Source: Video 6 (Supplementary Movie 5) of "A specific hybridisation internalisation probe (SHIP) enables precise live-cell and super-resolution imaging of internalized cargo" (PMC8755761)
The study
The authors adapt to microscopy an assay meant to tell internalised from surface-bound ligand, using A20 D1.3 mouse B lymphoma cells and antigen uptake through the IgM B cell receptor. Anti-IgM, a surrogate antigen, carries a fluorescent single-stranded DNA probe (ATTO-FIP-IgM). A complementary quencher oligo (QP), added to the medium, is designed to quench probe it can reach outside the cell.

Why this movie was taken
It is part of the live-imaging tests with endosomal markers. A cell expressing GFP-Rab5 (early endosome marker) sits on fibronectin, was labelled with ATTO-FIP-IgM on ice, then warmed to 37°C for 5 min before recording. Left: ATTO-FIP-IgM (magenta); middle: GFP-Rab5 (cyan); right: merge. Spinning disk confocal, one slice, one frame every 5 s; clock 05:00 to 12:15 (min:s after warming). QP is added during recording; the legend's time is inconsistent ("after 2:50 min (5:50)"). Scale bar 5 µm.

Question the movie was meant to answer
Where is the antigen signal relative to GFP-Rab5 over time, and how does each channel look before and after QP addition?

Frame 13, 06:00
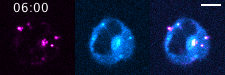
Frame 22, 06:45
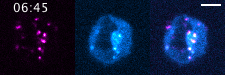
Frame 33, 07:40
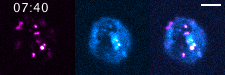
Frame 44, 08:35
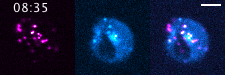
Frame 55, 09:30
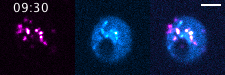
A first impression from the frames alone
Edge cluster survives quencher, straddles the cytosolic boundary and mostly lacks Rab5. Seen: when the rest of the membrane outline goes dark by 06:00, this cluster dims but stays visible to 12:15, becoming two-lobed and changing in brightness. It stays centred on the edge of the GFP-filled cytoplasm, with part appearing outside it (for example 08:15, 10:10, 11:00), and mostly has no matching Rab5. Inference: besides a pre-Rab5 compartment, it may be a narrow-necked membrane pocket, folded or microvillar membrane, a retraction structure poor in cytosol, or an adherent aggregate or shed vesicle that the quencher oligo penetrates badly. If so, 'bright after QP' would not always mean internalised, which matters for the assay.

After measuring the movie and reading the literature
Quencher-resistant antigen patch at the B cell's edge
After a quencher darkens nearly all antigen on a B cell's surface, one patch on the cell's outline stays lit for over six minutes, mostly without the early-endosome marker Rab5, and the movie cannot tell whether it is inside the cell or in a fold the quencher cannot reach.

The tests that would settle the meaning are missing: no membrane label, acid wash, second probe or z-stack exists for this cell. What follows is one cluster in one cell.

When quencher reaches the cell, almost the whole antigen outline goes dark within about ten seconds. One patch at the upper-left edge does not. It was already the brightest rim spot in that region. It is found in 76 of 76 later frames; its displayed signal falls to about a fifth, the rest of the rim to about a twelfth, and it then brightens 2.6-2.9 times.

In this cell the patch differs from other surviving antigen. Other edge spots and interior spots coincide with Rab5 contrast (94th percentile); the patch does not (66th), until the last 80 seconds (89th). It also lies nearer the edge, -0.38 against -0.64 um. Compared with the pre-quencher rim it moves outward by 0.4 um at most by one measure, 0.06-0.25 um by another, and not at all by the first measure at the end. That is blur-sized, so 'outside the cell' is not shown.

Other movies narrow the claim. Video 4 has an edge crescent in 127 of 132 frames, also Rab5-poor (58th percentile), that brightens about eightfold after quenching, but it lies slightly inward of the single pre-quencher frame. Video 7 has a resistant cap. Thus 2 of 5 movies show a persistent patch, and none of the four measured repeats the outward shift. Where a membrane label exists, surviving edge spots mostly sit 0.25-0.3 um inward, as sealed vesicles should, though the +/-1 um selection favours this and some spots lie on the membrane.

I favour sealed, early, Rab5-poor carriers beneath the membrane (about 65%). Brightening after quencher needs protected antigen arriving or coming into focus; a slowly entered pocket should dim. A fold closed to quencher remains possible (about 20%).

The paper shows edge antigen surviving quencher (Figs 1D, 3, 4, 5A, 6), only partial marker overlap (Fig. 2C), and reads it as endosomes near the membrane. Fig. S4A could not be opened. Sealed versus inaccessible was examined for macrophage virus compartments (PMC3342280). What is left is modest: a measured example showing that 'bright after quencher' at the edge of this cell needs a membrane label or acid wash before it is counted as internalised.

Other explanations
1. Folded or ruffled membrane or narrow-necked pocket that QP enters poorly (about 20%, inferred). For: on the outline, anchored over 6 min, Rab5-poor and cytosol-poor; the Video 7 cap dims slowly (79%, 65%, 47%). Against: a pocket slowly reached by QP should keep dimming, but this patch and the Video 4 crescent brighten. A pocket fully closed to QP, or a focus change, remains possible.
2. Adherent aggregate, shed vesicle or retraction remnant (about 10%). For: magenta with little GFP, slightly outward. Against: it begins within the antigen rim and most of its intensity stays within the GFP mask.
3. Bright surface patch only partly quenched, or display effects (about 5%). It was saturated before QP; but its later rise argues against this alone. Misregistration is excluded. Focus drift contributes: GFP level jumps near frames 10-14 and the nucleus leaves the slice late.

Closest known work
Nearest: PMC8755761 (source, opened) shows edge antigen surviving QP and partial endosome-marker overlap; what is left is the measured single patch (longevity, low Rab5, position) and the unaddressed question of access.
PMC3342280 (passages opened): HIV-containing macrophage compartments tested with antibodies, ferritin and 3-kDa dextran; most are closed, a minority of smaller peripheral ones connect to the surface. Same 'sealed or only inaccessible' question; different cell, cargo and probe.
PMC9097226 (passages opened): review of B cell antigen uptake; no such patch in the passages read.
PMC3751737, PMC4919869, PMC2515344, PMC8419706: search openings only, not opened: surface-connected compartments in macrophages and dendritic cells, endophilin A2 uptake in B cells.

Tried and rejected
Channel shift as cause: rejected, under about 0.25 px in all epochs. Rab5 absence as a detection failure: rejected, other spots score high by the same test. The claim that the patch lies outside the cell: rejected, threshold-dependent and blur-sized, and no outward shift in Videos 4 or 5. The claim that low Rab5 makes this patch exceptional: weakened, Video 4 edge spots are also near chance. The first tracker jumped to inner spots near frames 61 and 70. A first measurement of Videos 4 and 5 failed and was repeated. Limits: mean or summed display values, not raw intensities; frames are not independent; angle sectors and regions in Videos 4 and 7 were chosen after viewing.

